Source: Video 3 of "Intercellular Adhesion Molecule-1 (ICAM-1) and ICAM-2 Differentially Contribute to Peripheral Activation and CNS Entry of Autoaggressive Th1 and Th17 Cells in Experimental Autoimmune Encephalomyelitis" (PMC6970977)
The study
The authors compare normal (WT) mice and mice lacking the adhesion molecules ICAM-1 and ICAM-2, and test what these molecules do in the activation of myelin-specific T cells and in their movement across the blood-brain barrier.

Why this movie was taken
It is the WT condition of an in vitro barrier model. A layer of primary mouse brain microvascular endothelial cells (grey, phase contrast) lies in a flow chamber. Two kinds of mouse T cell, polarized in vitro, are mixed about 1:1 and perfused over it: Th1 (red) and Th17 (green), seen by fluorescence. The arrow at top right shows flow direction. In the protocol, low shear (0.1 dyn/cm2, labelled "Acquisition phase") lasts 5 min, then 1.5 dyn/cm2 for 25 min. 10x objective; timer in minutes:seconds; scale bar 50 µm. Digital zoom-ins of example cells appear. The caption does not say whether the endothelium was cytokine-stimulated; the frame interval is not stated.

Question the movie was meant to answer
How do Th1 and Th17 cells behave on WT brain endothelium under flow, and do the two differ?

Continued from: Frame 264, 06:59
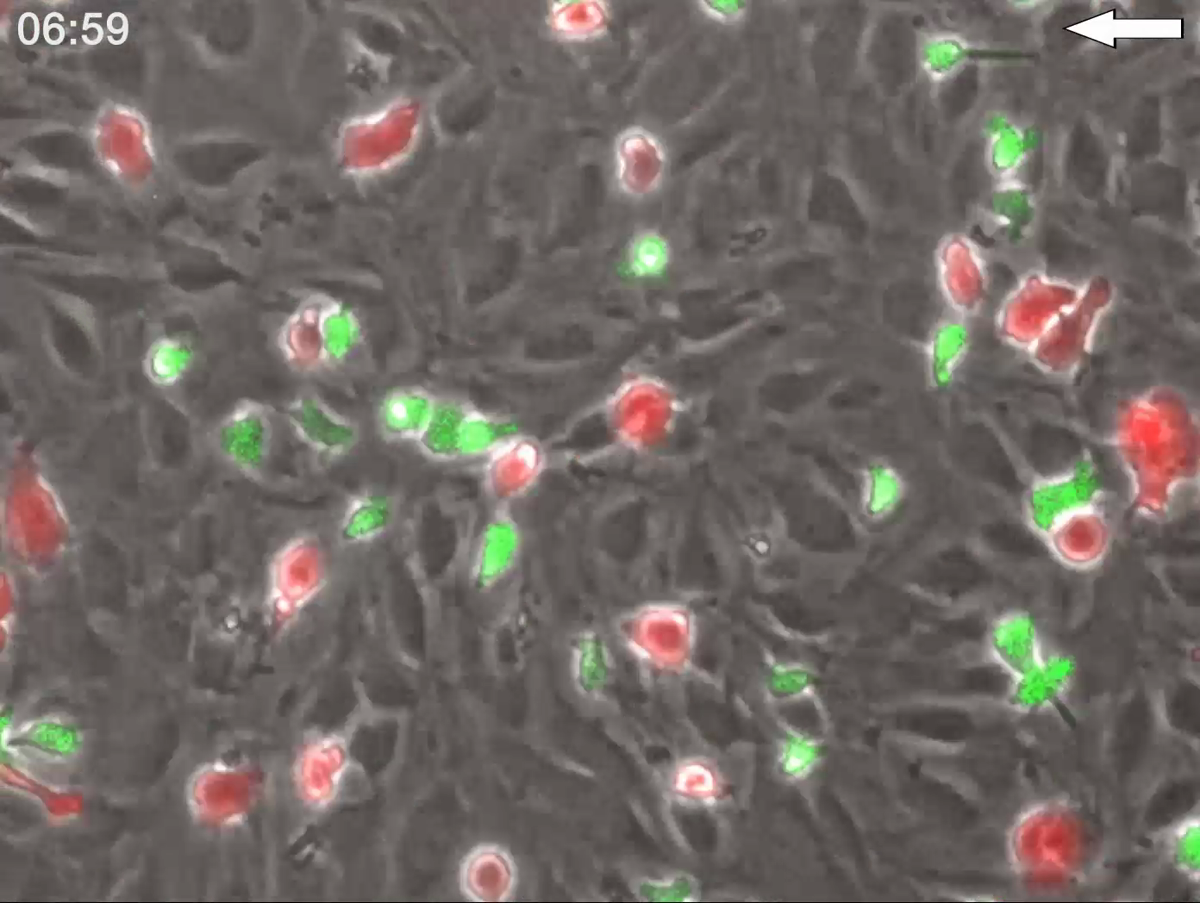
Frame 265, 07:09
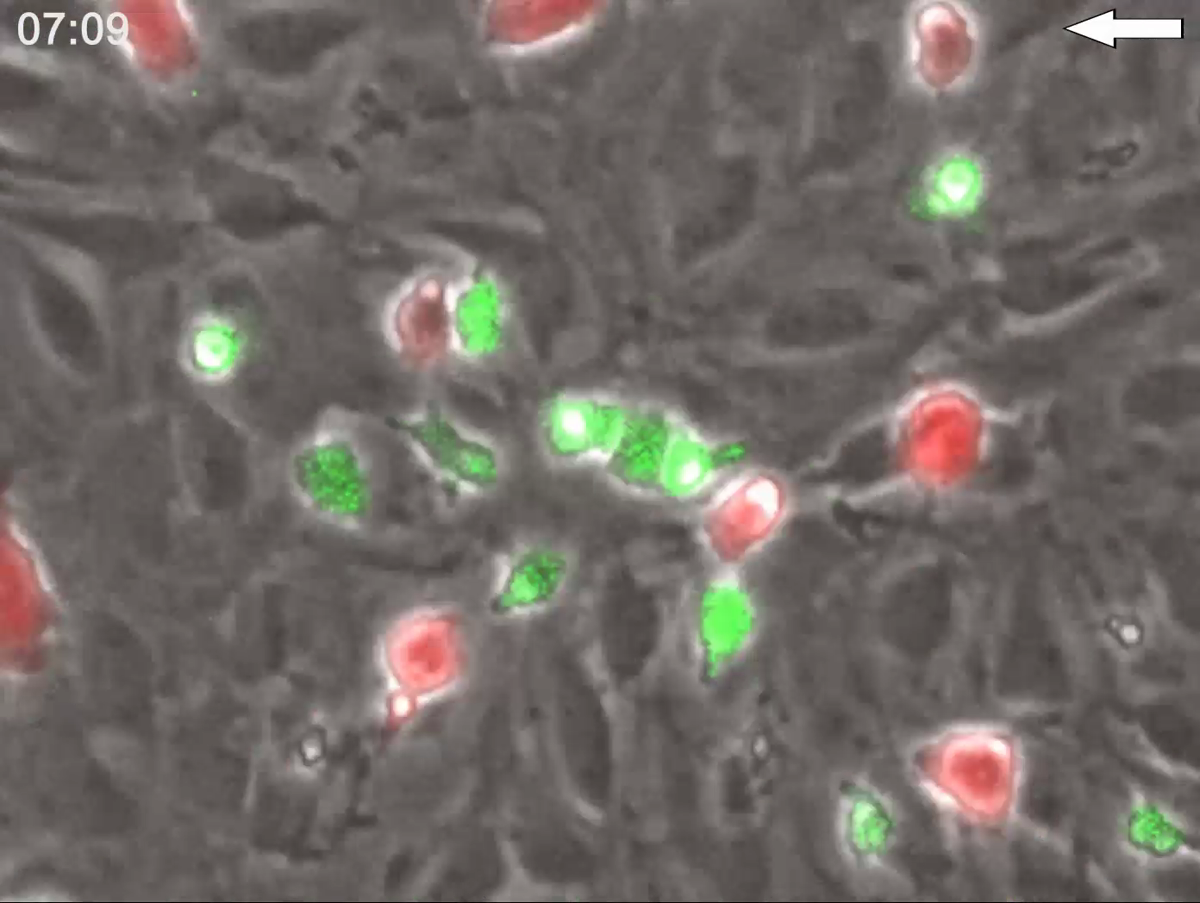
T cells of both subsets stay adherent over these ten seconds, most shifting by much less than a cell diameter despite the strong flow. The apparent enlargement is digital zoom, so it does not indicate spreading or cell growth.

Shape changes more than position. A Th1 cell's main body draws up from elongated to rounder while a small knob stays attached by a narrow neck, probably a contracting rear (uropod) still held by adhesion bonds, although a bleb or adherent fragment is possible. A Th17 cell nearby also becomes rounder but keeps a thin tail, so both subsets show this front-rear asymmetry. Another Th1 cell becomes more clearly triangular, pointing downstream, probably as it polarizes.

One round, bright Th17 cell has a dim skirt on one side, perhaps an early protrusion. It changes little, so crossing cannot be inferred, and no subset difference in behaviour is evident.

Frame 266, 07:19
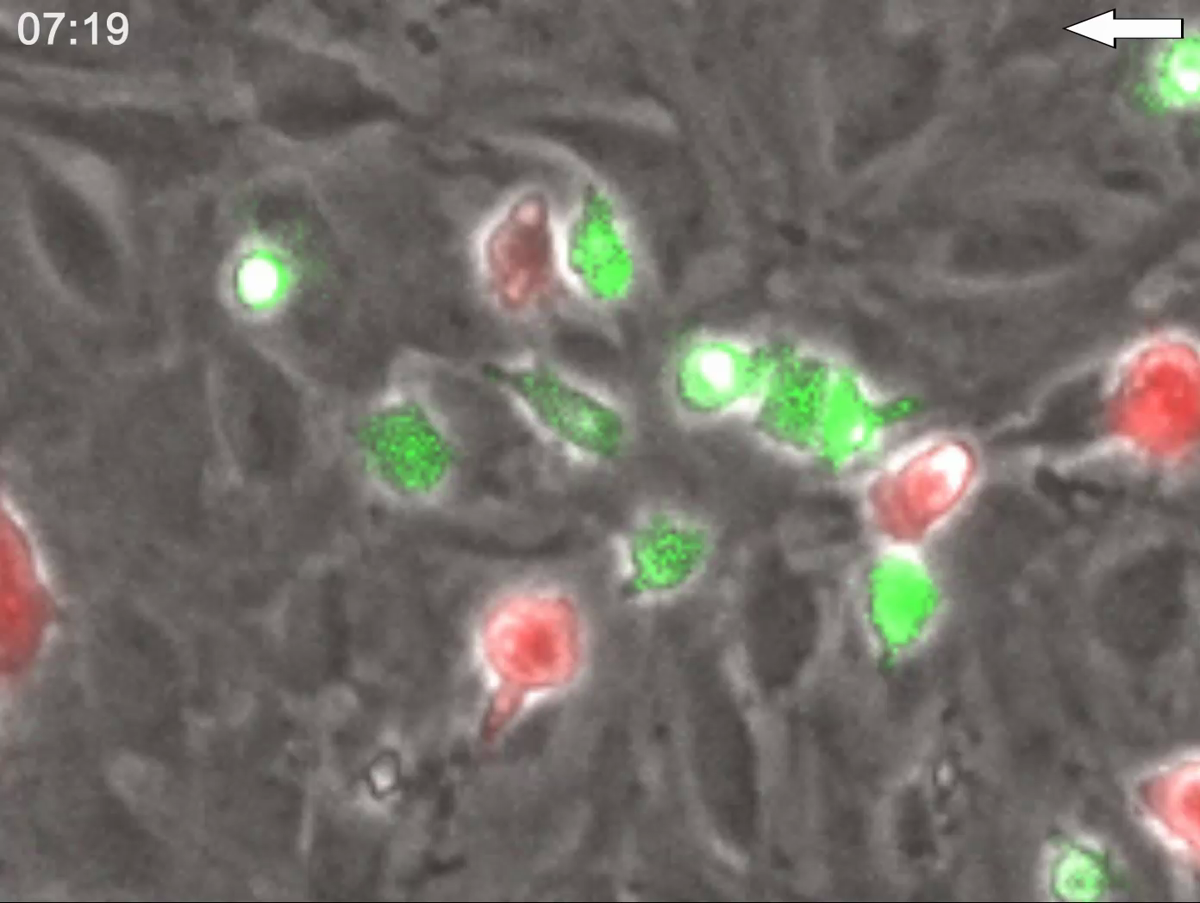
T cells of both subsets keep remodelling on bonds that hold: once the continuing zoom is allowed for, almost every cell lies where it was ten seconds ago, so the flow is not carrying them.

The Th1 cell with the knob is the most informative. The bright bead is gone, and a continuous, tapered tail now joins the round body, its tip still at the same spot. This supports an anchored uropod over a bleb or loose fragment; cytoplasm probably moved into the knob and neck, or the membrane stretched as the body pulled away.

Th17 cells remodel similarly. One beside a dim Th1 cell draws out a point, another looks smoother and more elongated, and a third becomes broader and more evenly dim, probably flattening. Their tails point in different directions relative to flow, so drag alone does not set polarity. In the Th17 cluster, the round end cell and its neighbours narrow at their junction but stay together. None of these changes demonstrates crossing.

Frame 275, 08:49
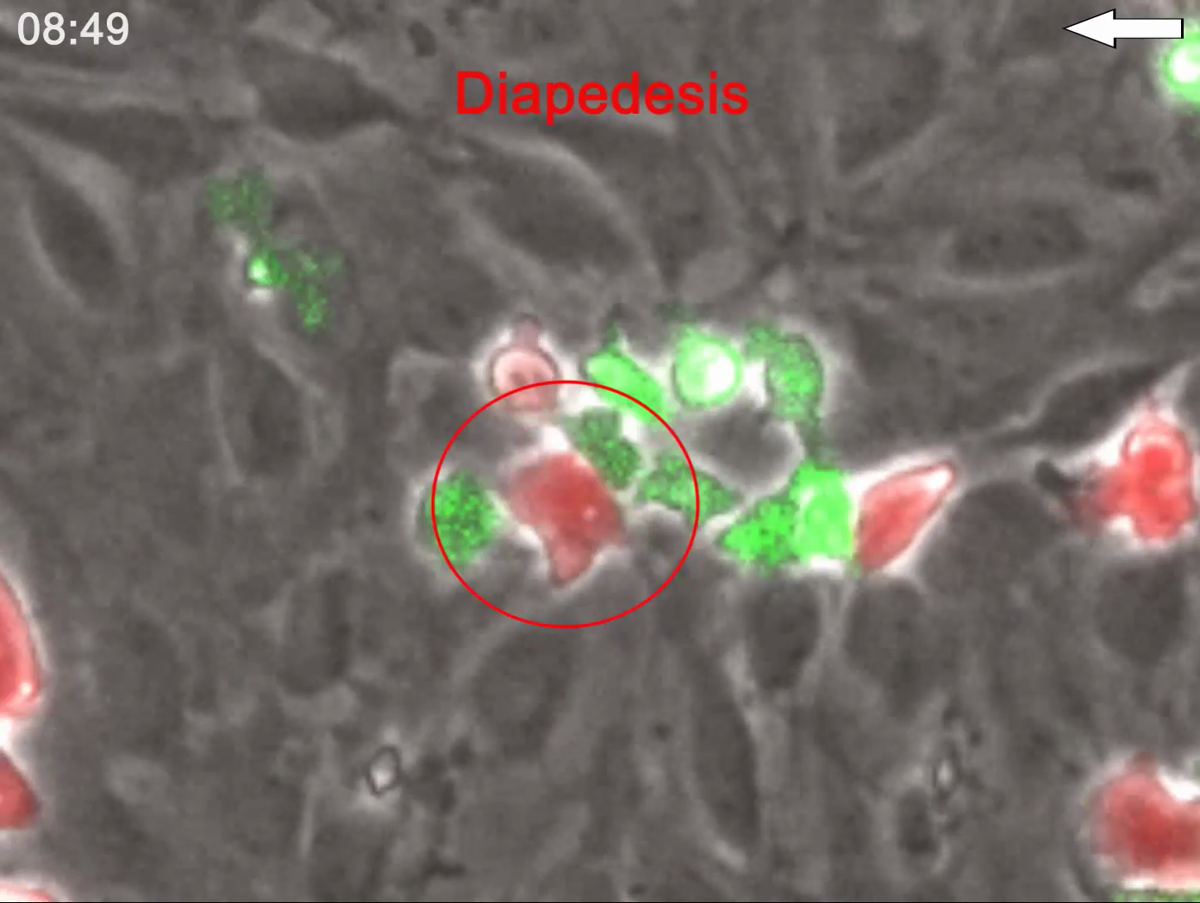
The circled Th1 cell has begun the sequence the authors label diapedesis, but the frames do not yet show it crossing. Its round body spreads into a broad, dimmer, angular cell by about 08:09, then advances nearly a cell diameter across the flow, with the tail shortening. Actin-driven spreading at the front and rear contraction probably drive this. A partial bright rim suggests it remains at least partly above the endothelium.

A Th17 cell gives the stronger sign of crossing. The round cell with the dim skirt shrinks to a small bright knob while dim, halo-poor lobes expand on two sides. The skirt I called uninformative was therefore probably its early protrusion under the endothelium, and it is a Th17 cell that first shows this transfer in this view.

Several other Th17 cells crawl toward the circled Th1 cell, from both sides across the flow. They may share a permissive crossing site or local chemokine cue, though chance encounters are possible; drag cannot explain the convergence.

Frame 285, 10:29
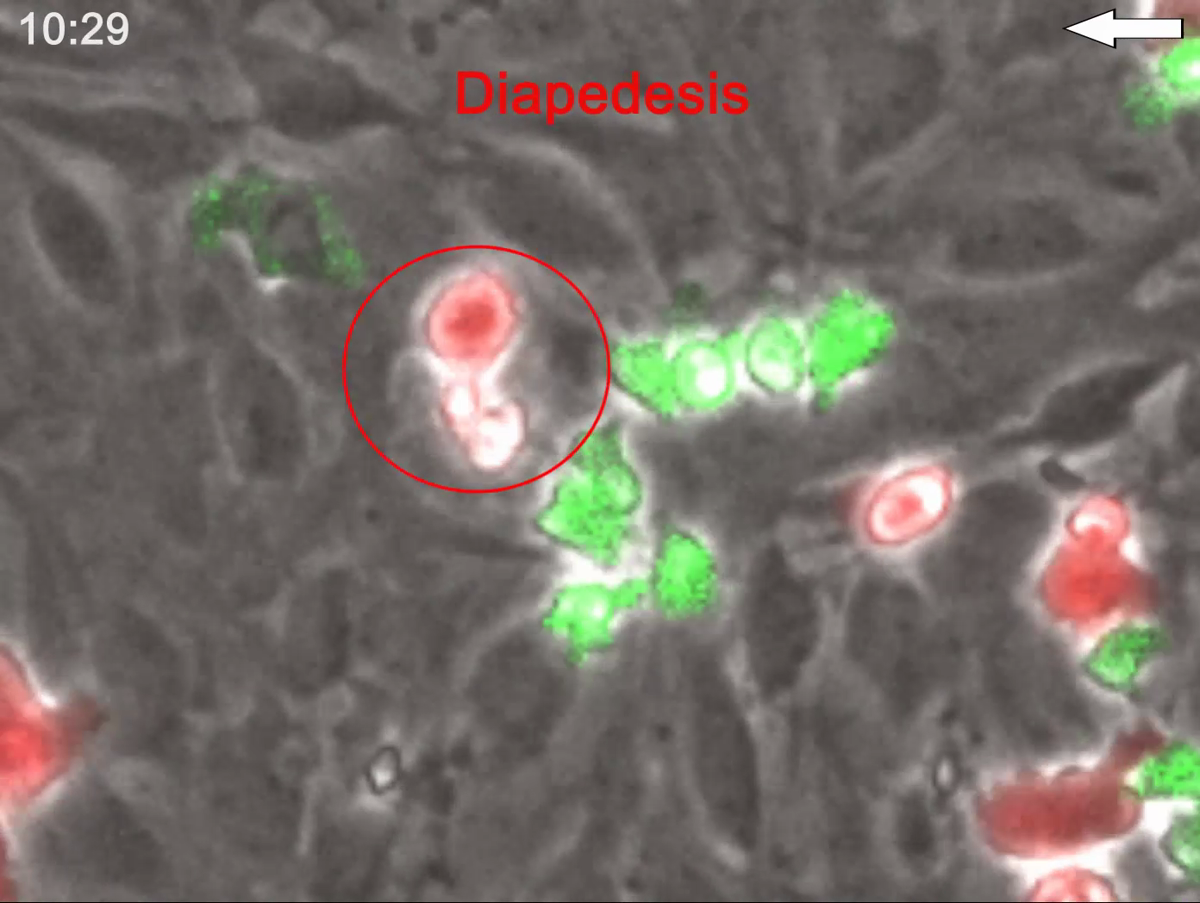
A Th17 cell, outside the authors' circle, appears to complete its crossing first. Its remaining bright knob is gone by about 09:09, and the cell persists as a broad, dim, patchy crescent. The loss of the raised body while the flat part remains fits its last volume, probably including the nucleus, passing beneath the endothelium.

The circled Th1 cell is still searching. It travels about two cell diameters, mainly across the flow, overtakes a smaller Th1 cell and trails a tail that shortens. By 10:29 it is round with a strong halo, so its earlier spreading was reversible and it remains luminal. The smaller Th1 cell becomes lobed behind it, perhaps touching it or attached.

The Th17 cells do not follow it: they regroup, and one creeps upstream past its former position. This weakens my idea of a shared crossing site there, favouring transient contacts, although local cues remain possible.

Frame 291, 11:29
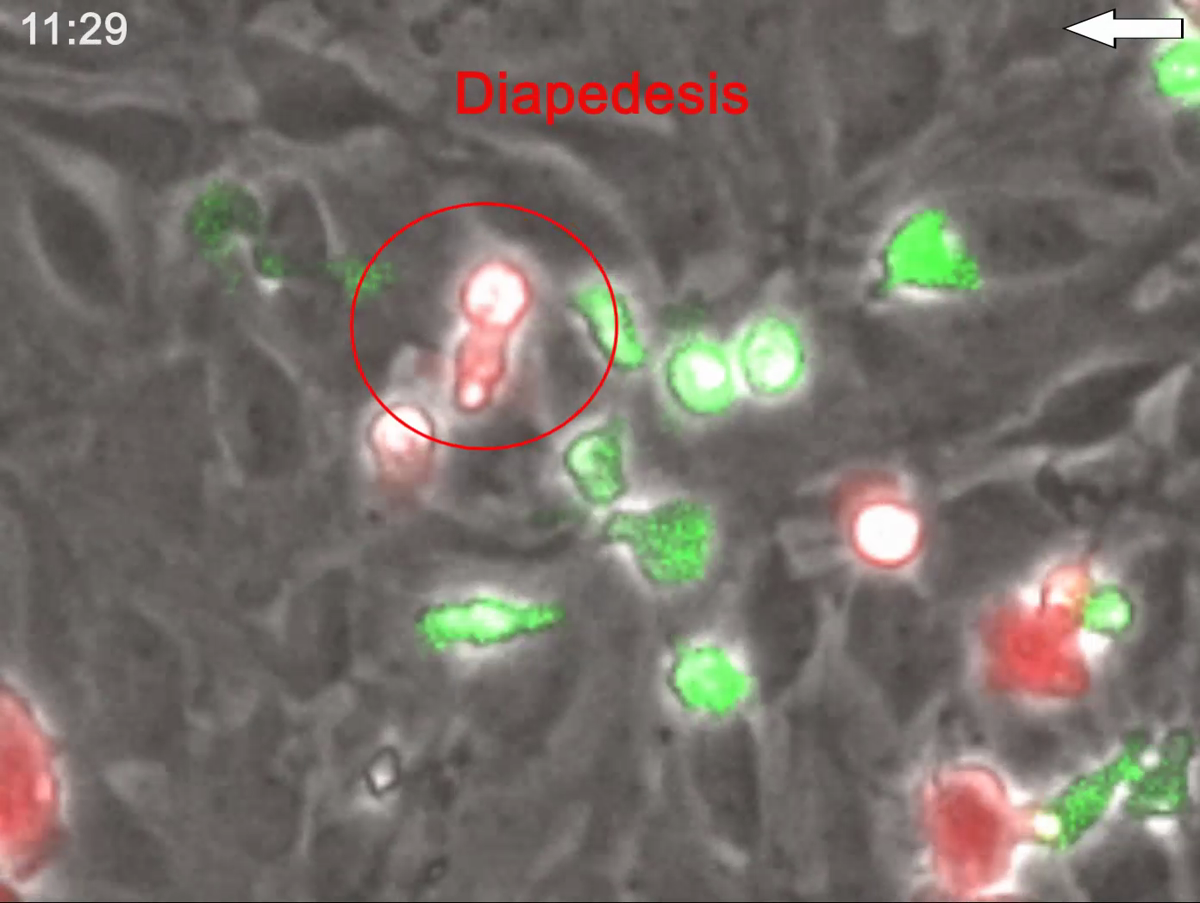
The circled Th1 cell pauses and repolarizes but still has not crossed. Its head shifts less than one diameter as it becomes smaller and brighter, while a tapered tail fills out behind it, probably as cytoplasm moves into the uropod. Strong halos along both parts place it on the luminal side. The smaller Th1 cell detaches by 10:59 and moves downstream, so their contact was transient; part of the lobed shape I assigned to it was probably the circled cell's tail.

The Th17 cells disperse, further weakening a shared crossing site: one crawls upstream, another elongates downstream, and two stay round and anchored. An apparently single Th17 cell resolves into a compact cell and a broad, dim, patchy one that slides upstream, so they had overlapped, perhaps at different levels.

The Th17 cell thought to have crossed thins into separated patches without regaining a raised body, consistent with continued spreading beneath the endothelium. Upstream, a Th1 cell rounds beside a dim patch, possibly an early protrusion.

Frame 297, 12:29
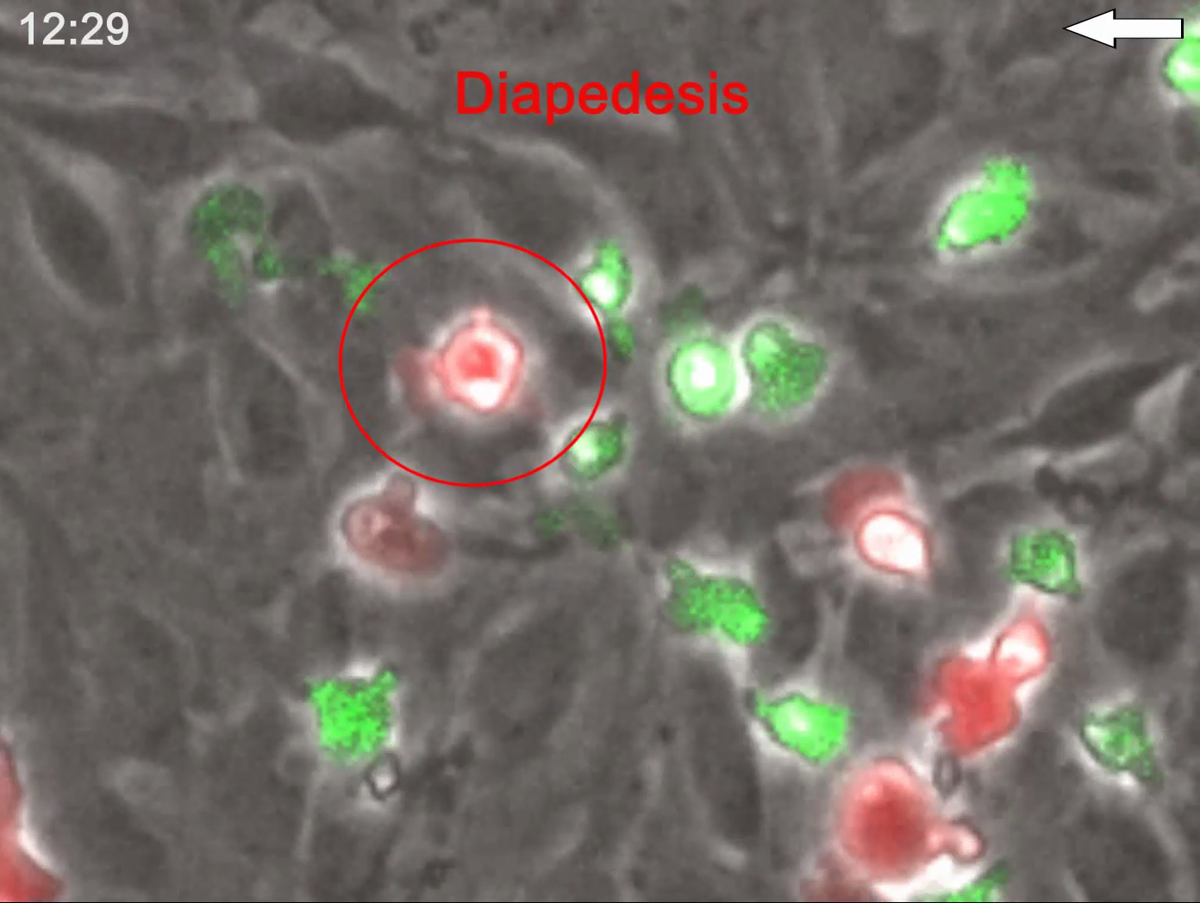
The circled Th1 cell reverses its polarity and may now be starting to cross. From 11:29 to 12:09 its bright former head shrinks to a knob while the former tail swells. By 12:29 the cell has gathered into one compact body there, so what I called a uropod filling was probably the start of this reversal. A dim lobe on its downstream side, only faint at first, becomes distinct by 11:59 and may be an early protrusion beneath the endothelium. The remaining halo keeps most of the cell luminal.

The smaller Th1 cell loses its bright body into a broad, dim shape within about 20 seconds. A rim and small projection are clear by 12:29, so flattening on top remains as plausible as crossing.

One of the paired round Th17 cells also spreads and dims, and another shrinks near a growing dim patch, perhaps its own protrusion. The upstream Th1 cell keeps its bright body beside its patch, becoming teardrop-shaped. Other Th17 cells crawl both with and against flow.

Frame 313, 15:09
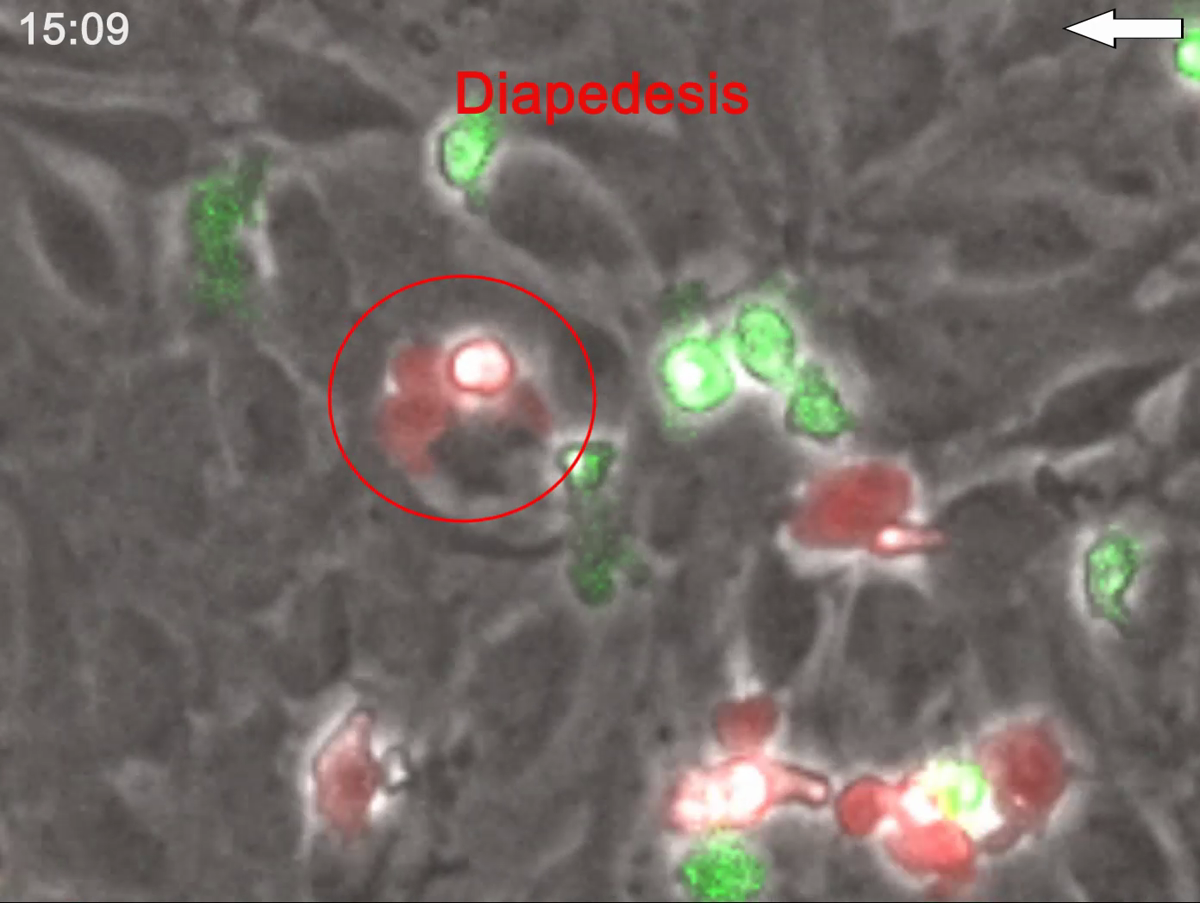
The circled Th1 cell is now part-way through diapedesis. From about 13:49 its dim downstream lobe grows and a second appears upstream, while the bright body shrinks to a small round knob that stays in place. By 15:09 the lobes curve around a dark area, probably an endothelial nucleus, as expected if the cell is pushing actin-rich protrusions beneath the endothelium. The knob's halo shows that the rear is still luminal.

Two neighbours show the same transfer. The upstream Th1 cell's teardrop narrows to a thin, bright spike as its patch broadens, so the patch was its own protrusion and crossing is nearly complete. A small Th17 cell keeps a knob while its dim part lengthens. The crossed Th17 cell regathers its patches into a dim strip, probably still motile underneath.

By contrast, the smaller Th1 cell crawls away across the flow with a strong halo, and the dimmed Th17 partner becomes compact again, so both had probably only flattened on top. Both subsets cross similarly here.

